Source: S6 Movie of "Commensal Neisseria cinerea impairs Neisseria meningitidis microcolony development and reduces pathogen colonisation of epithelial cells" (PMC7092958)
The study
The authors infect monolayers of A549 human respiratory epithelial cells with the commensal Neisseria cinerea, the pathogen Neisseria meningitidis, or both, and examine how the bacteria behave on the cells and whether one species affects the other.

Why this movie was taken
It is a co-infection in which the commensal lacks type IV pili (surface filaments), for comparison with the pathogen alone and with the pathogen plus wild-type commensal. Red is wild-type N. meningitidis 8013 expressing sfCherry; green is N. cinerea 346TΔpilE1/2 expressing GFP. Both were added at an MOI of 50. The epithelial cells carry no fluorescent label. One panel, wide-field live imaging at 37°C. The caption gives 10 min per frame, starting 1.5 h after infection. Its stated 6 h period, the 4.5 h of imaging in the methods and the 61 frames in the file do not agree, so the end time is uncertain. No clock or scale bar is visible in the first and last frames.

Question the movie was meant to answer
How are the two kinds of bacteria arranged on the cells over time, and how do any groups of meningococci change in size and position?

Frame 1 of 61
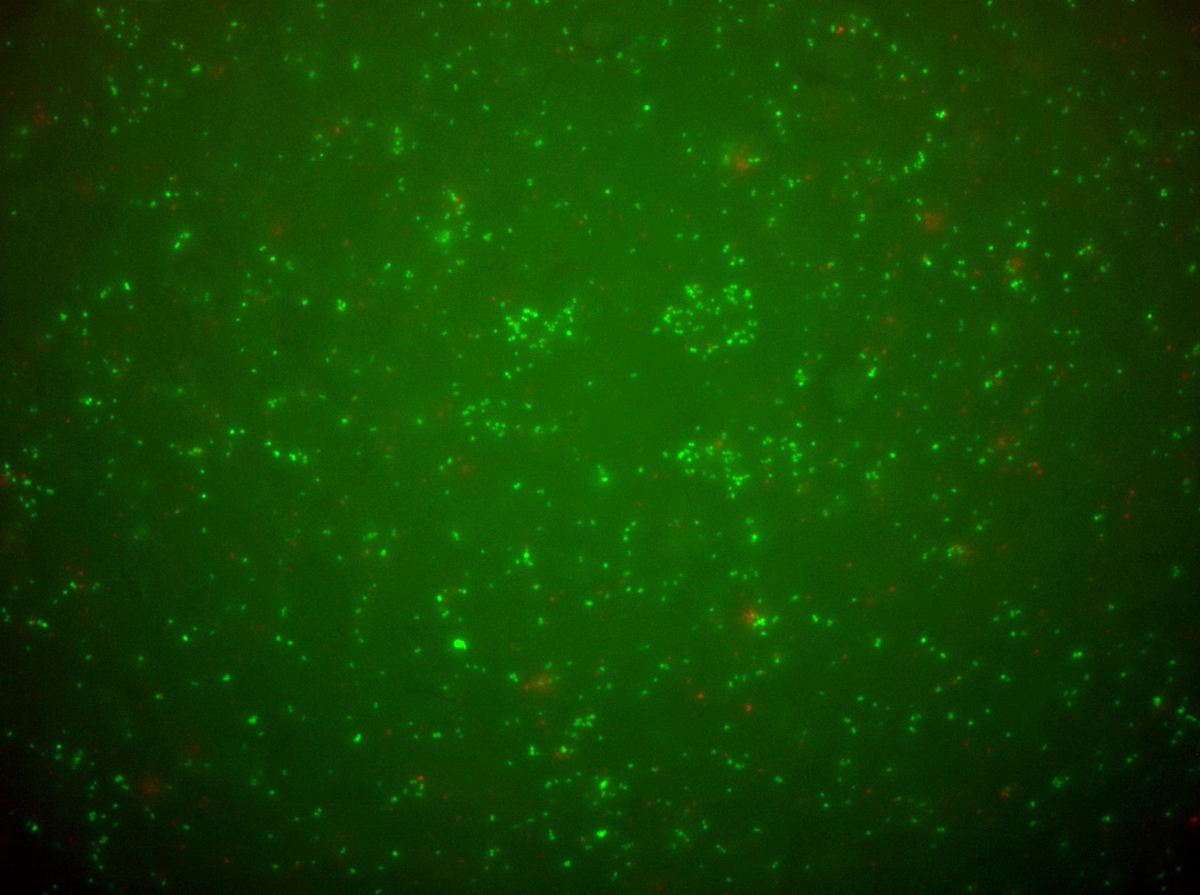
Two Neisseria species share the surface of an A549 epithelial monolayer, about 1.5 h after infection. Wild-type meningococci, carrying sfCherry, make type IV pili, filaments that in other work extend, bind and retract, drawing cocci to each other and onto host cells and powering crawling. Pilus-bound meningococci typically gather into microcolonies that grow by division, recruitment and fusion. The GFP-expressing N. cinerea lacks the pilin genes, so it should attach only through other surface adhesins, without pilus-driven aggregation or movement. The movie therefore asks how meningococcal groups develop when the commensal is present but cannot join in through pili.

At this point N. cinerea is already widely attached, mostly as single cocci and pairs, the latter expected of dividing diplococci. It concentrates in several loose, rounded patches where the bacteria stay separate; these probably mark individual host cells that bind it well, though the unlabelled epithelium cannot confirm this. Meningococci appear sparser and dimmer, as single spots and a few small, diffuse groups, probably early microcolonies, some with N. cinerea beside them. Their blur suggests they sit above the focal plane, so the sfCherry signal may undercount them. Neither species has yet built a large aggregate, and one frame cannot show movement.

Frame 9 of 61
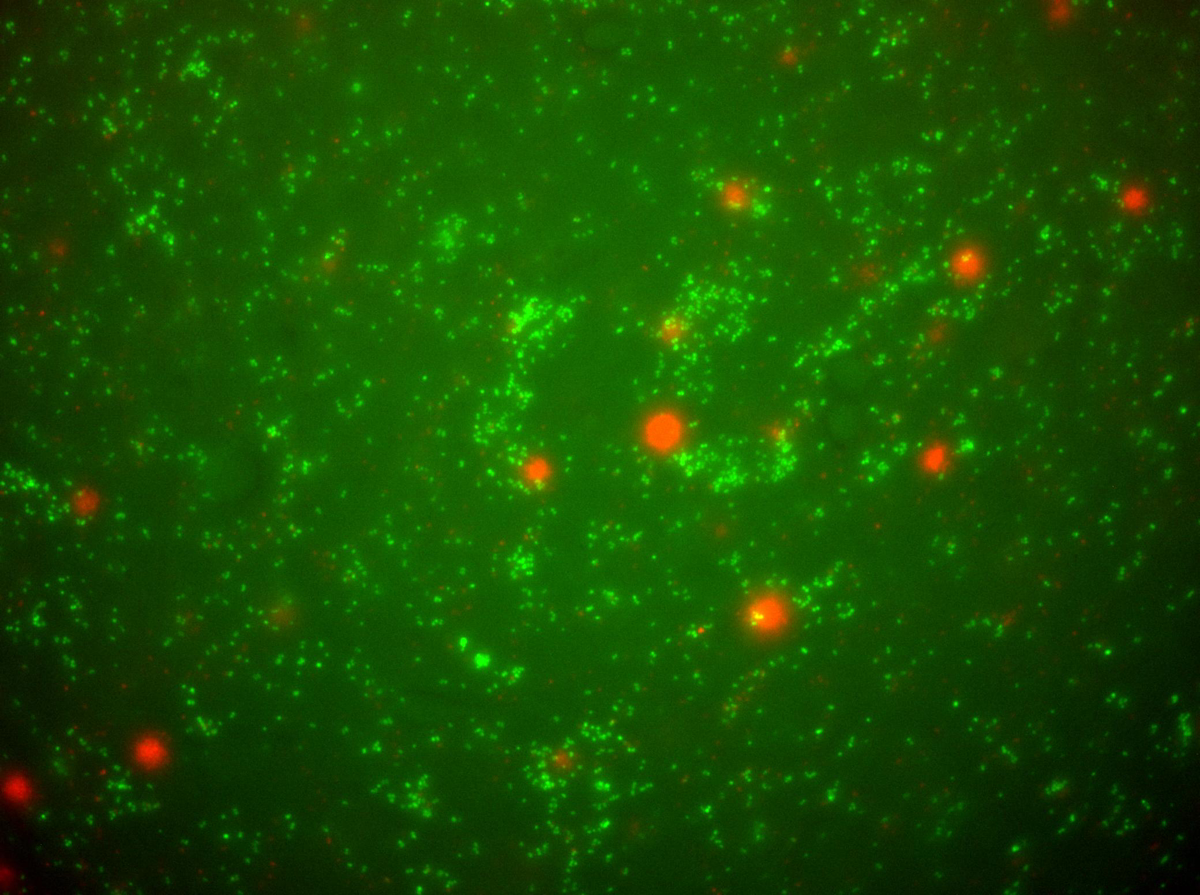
The meningococci have gathered from sparse cocci and faint clusters into compact, rounded microcolonies, over about 80 min by the caption's interval. The central colony becomes conspicuous within the first 30 min and then enlarges, too fast for division alone, so recruitment or fusion probably contributed, although settling into focus could exaggerate the change. A neighbouring cluster disappears as the large colony below the centre expands, which suggests a merger, but detachment is possible, as another early colony also vanished. In other work, cycles of pilus binding and retraction make such aggregates behave like liquid droplets, which would explain their round outlines.

N. cinerea instead becomes more numerous while remaining as separate cocci and pairs. Its main patches stay roughly in place and fill in, consistent with division of attached bacteria plus some new attachment. It borders several microcolonies, with a few GFP spots overlapping them, though wide-field imaging cannot tell mixing from bacteria lying above or below. So a pilus-less commensal nearby does not prevent meningococcal aggregation.

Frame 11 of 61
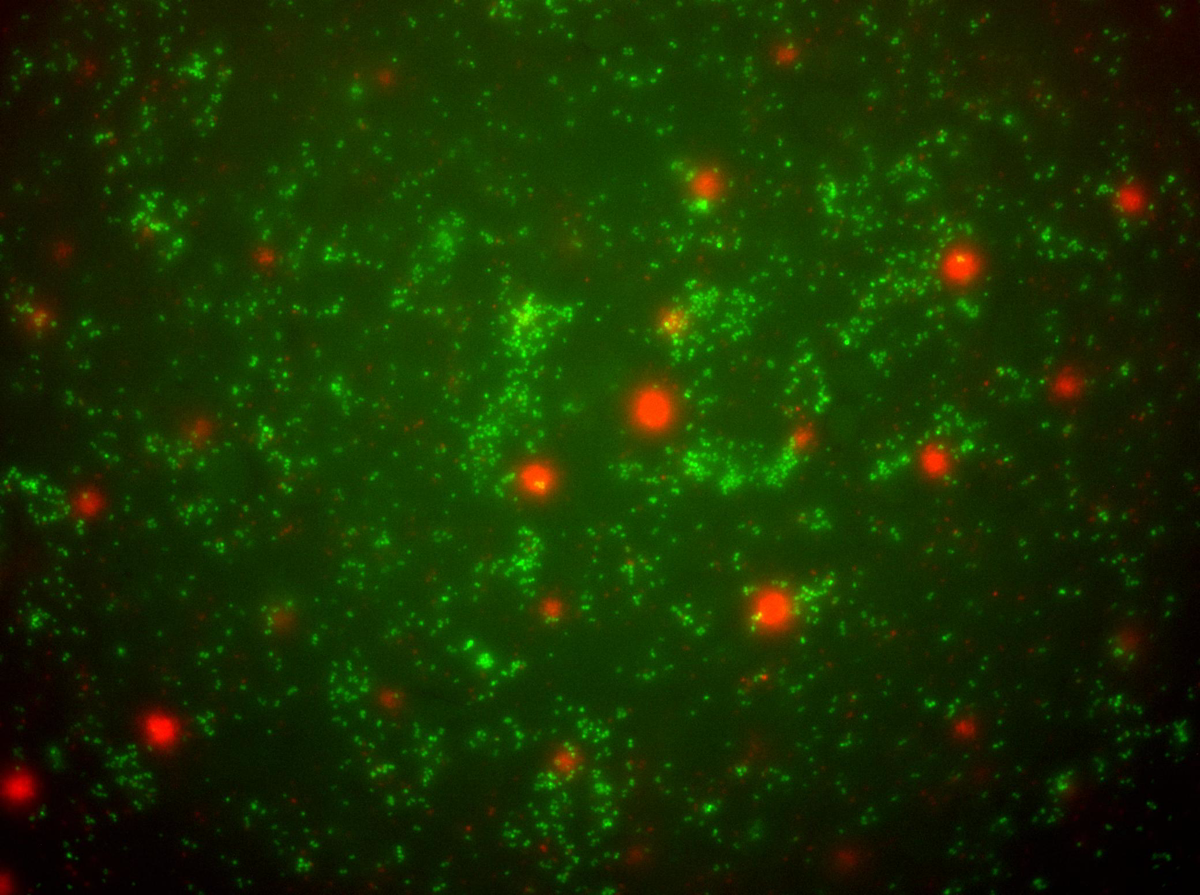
The meningococci keep building microcolonies, and while the large ones hold and slowly grow, the small ones turn over quickly. In 20 min several new small, hazy clusters appear across the monolayer, while others vanish, and a few are seen only briefly in between. Such rapid turnover suggests that preformed aggregates are landing, drifting or detaching, rather than each cluster growing in place from one coccus. Established colonies are better anchored: the one beside the central colony has enlarged, and the central colony has shifted by about half its diameter without merging. Pilus retraction could move it, but so could host-cell movement or flow.

N. cinerea still forms no compact aggregates. Beside the central colony its cocci trace a curved band around a sparsely colonised area, perhaps following the edge of a host cell. A few GFP spots remain over or against meningococcal colonies; these colonies look less mixed partly because the diffuse GFP background has dropped, so that change is not evidence of the species separating.

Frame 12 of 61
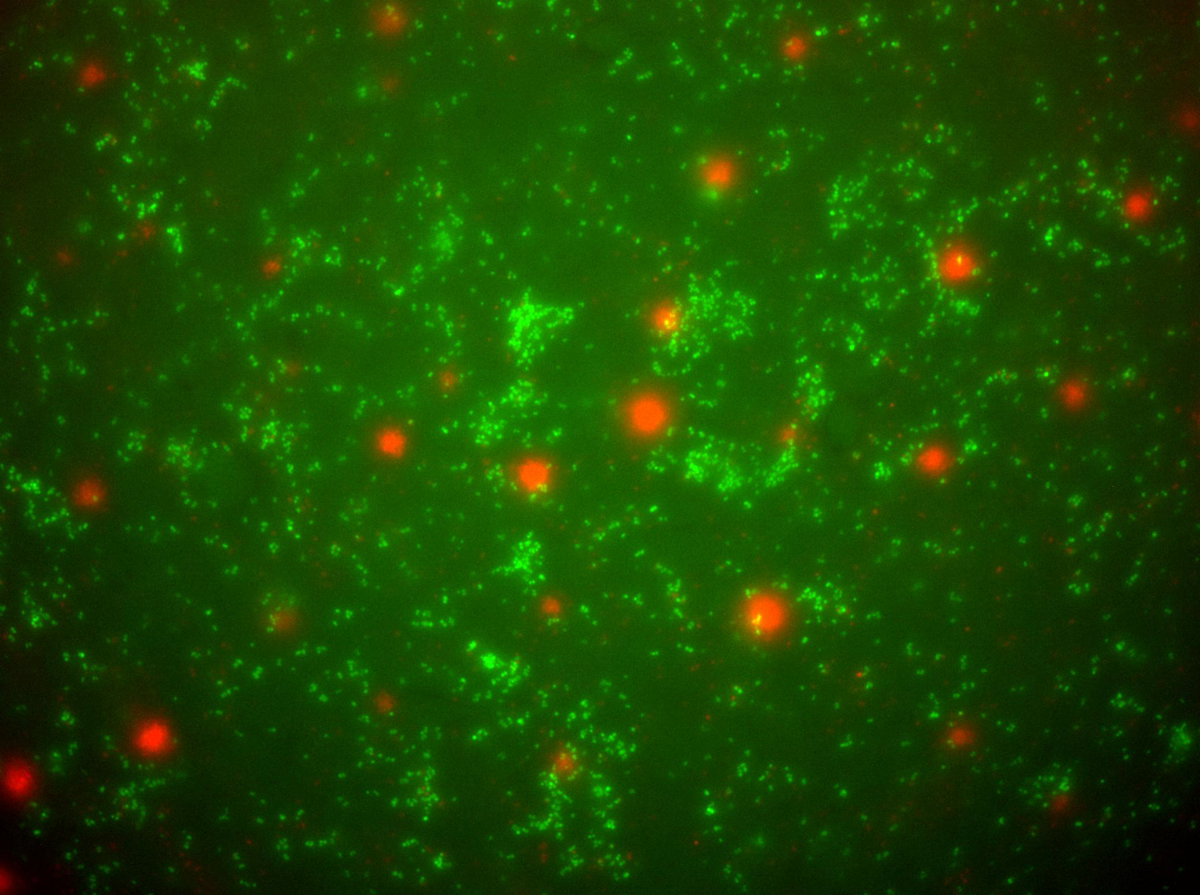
A meningococcal microcolony has appeared already compact beside the colony left of centre, where the previous frame showed no comparable aggregate. Ten minutes allows at most a fraction of a division cycle, so this group almost certainly assembled elsewhere and landed or moved in, supporting the earlier idea that preformed aggregates seed the surface. A hazy aggregate hung close to this site 20 min earlier, and may be the same one settling. Smaller clusters also arrive, while several hazy ones toward the edges vanish. The large colonies barely shift or grow, whereas the small one above the central colony becomes brighter and more compact, through recruitment, tightening or settling into focus. It still overlaps GFP-expressing cocci.

N. cinerea left of centre draws into a denser patch, and the trail of cocci below it breaks into separate clumps. The same gap was open 20 min earlier and bridged in the previous frame, so the cocci are being shifted back and forth rather than gathering steadily. Lacking pili, they were probably carried by host-cell movement or shape change. The curved band persists.

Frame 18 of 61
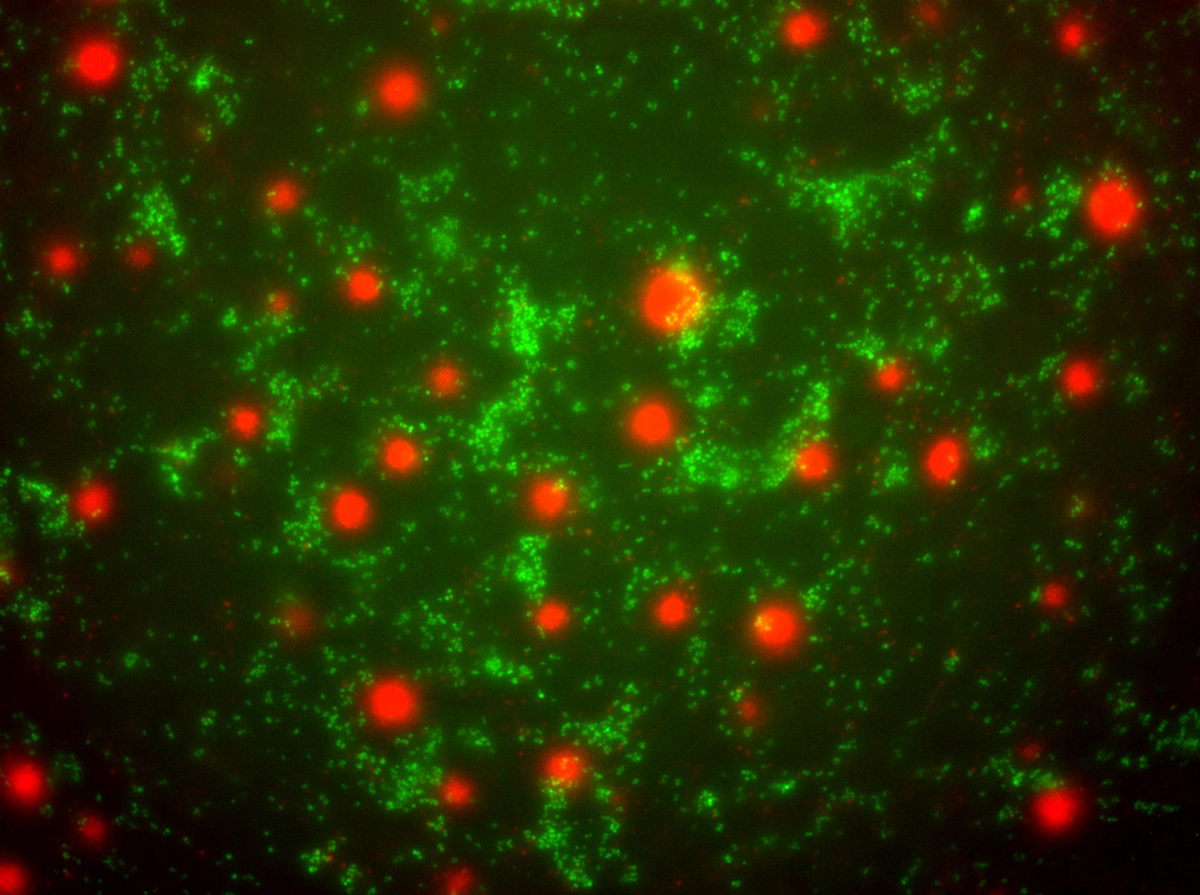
Meningococcal microcolonies are now growing largely by fusion and recruitment. Above the central colony, the upper of two neighbours enlarges, moves toward the lower and merges with it in the last 10 min, leaving one large aggregate with GFP-expressing cocci spread over one side. To the right, another colony leaves its place as a neighbour becomes large and elongated; that neighbour then rounds up, as expected if the two coalesced and relaxed like a droplet. Pilus retraction is probably pulling such aggregates together once they touch, though host-cell movement or flow may bring them close. Established colonies are therefore less firmly anchored than I suggested, although the central one barely shifts. More compact colonies have also appeared across the monolayer, some too quickly to have grown in place.

N. cinerea thickens its patches, including a new branching one at upper right, but stays as separate cocci. One meningococcal colony compacts and grows at the end of the curved band, so close commensal contact does not block aggregation.

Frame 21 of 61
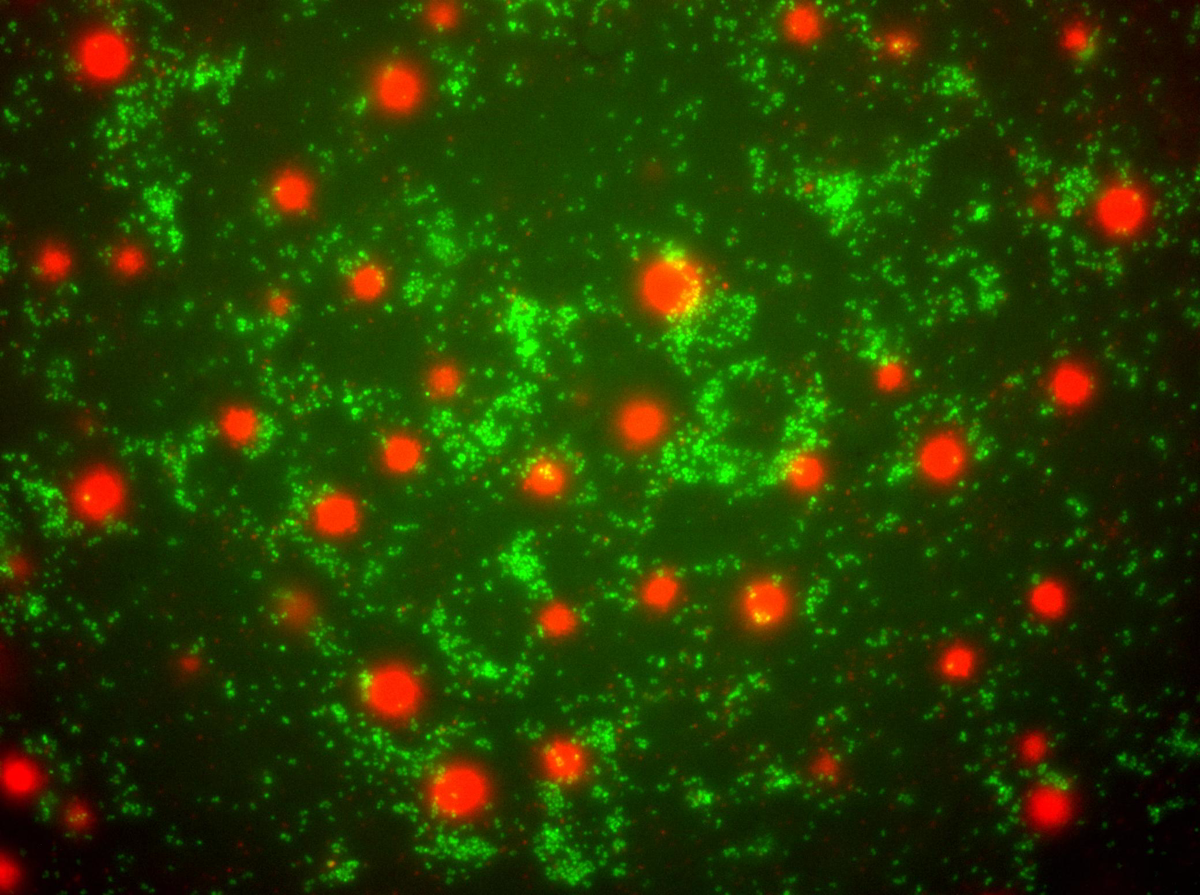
Meningococci are still building large colonies by merging whole aggregates. Near the lower edge, a hazy aggregate, probably above the focal plane, appears beside a small colony, and 10 min later one large, round colony sits there. Pilus retraction probably drew the two together and rounded the product, as for a liquid droplet. The aggregate may have been the one at the adjacent edge of the field, which leaves its place as the newcomer appears, or it may have settled from the medium. At lower right, another compact colony appears within 10 min, again too fast for division. The colony at the left margin grows more steadily, fitting recruitment plus division.

N. cinerea looks denser, partly because focus has sharpened, and its curved band now nearly rings the sparse area, fitting host-cell edges. On the colony formed by the earlier fusion, GFP cocci remain along one side, suggesting that without pili they adhere or get trapped but do not mix freely, though wide-field imaging cannot resolve depth.

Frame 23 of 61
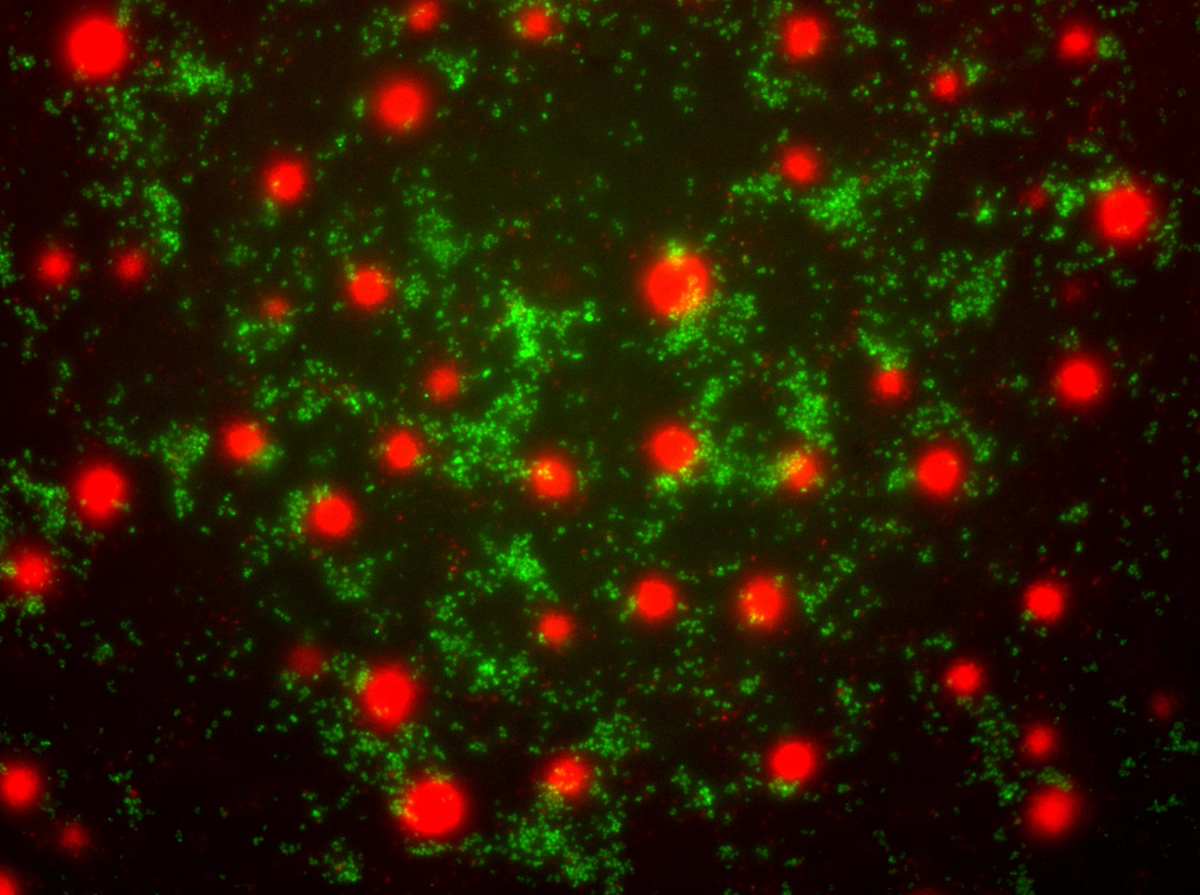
Meningococci keep enlarging microcolonies by capturing other aggregates, and a large colony can itself be displaced as it does so. Near the lower edge, a faint small cluster appears beside the large colony; 10 min later it is gone, and the colony has shifted to its side and enlarged. This fits fusion, probably with pili pulling the two together, though detachment and drift remain possible. At the top margin a compact colony appears within 10 min, while right of the lower centre and beside the branching N. cinerea patch hazy clusters become bright, compact colonies just as quickly, again favouring arrival or settling over division.

The central colony itself, nearly stationary until now, moves by more than half its diameter within 10 min, then settles against the curved N. cinerea band, with GFP cocci along its rim. Pilus-driven crawling, host-cell movement or flow could carry it. N. cinerea patches persist without rounding up; their dimming accompanies a falling GFP background, so it is weak evidence of loss.

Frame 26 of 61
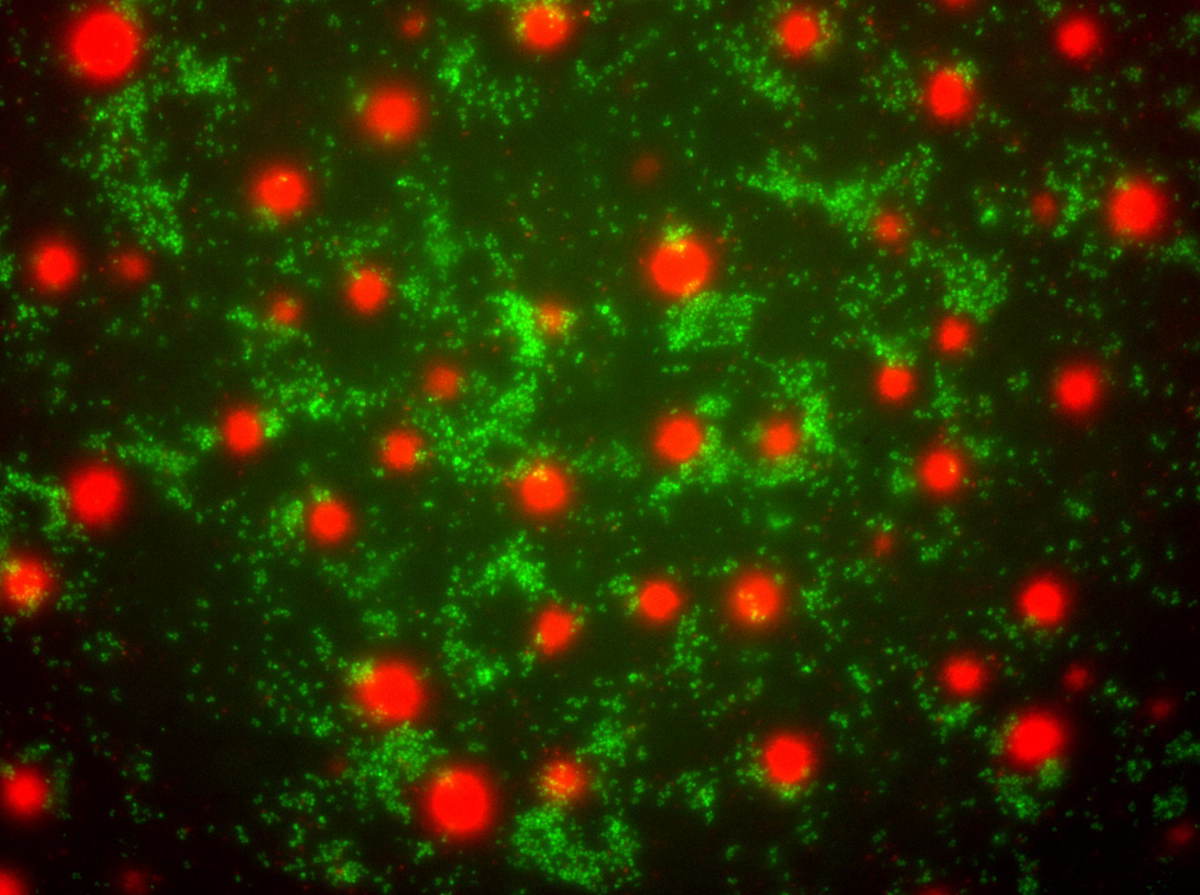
Meningococcal microcolonies are still coalescing, and one fusion can now be followed step by step. At lower right, two neighbouring colonies touch within 10 min as a two-lobed body, and by the next frame they form one larger, round colony. This is the clearest support yet for droplet-like fusion, probably driven by pilus retraction. Another colony leaves the branching N. cinerea patch, first moving most of its own diameter and then vanishing just as a small colony farther toward the upper right enlarges abruptly. It probably travelled there and fused: the enlarged colony is about the size expected if the two pooled their volumes. Detachment plus a separate arrival remains possible.

N. cinerea stays behind when that colony departs. The meningococcal colony bordering the curved band also moves off cocci that overlapped it, leaving most of them beside it, so much of that overlap was probably stacking or loose contact rather than mixing. Beneath the large fused colony above the centre, N. cinerea forms a denser, straight-edged, single-layer-like patch, perhaps bounded by one host cell, with division possibly filling it in.

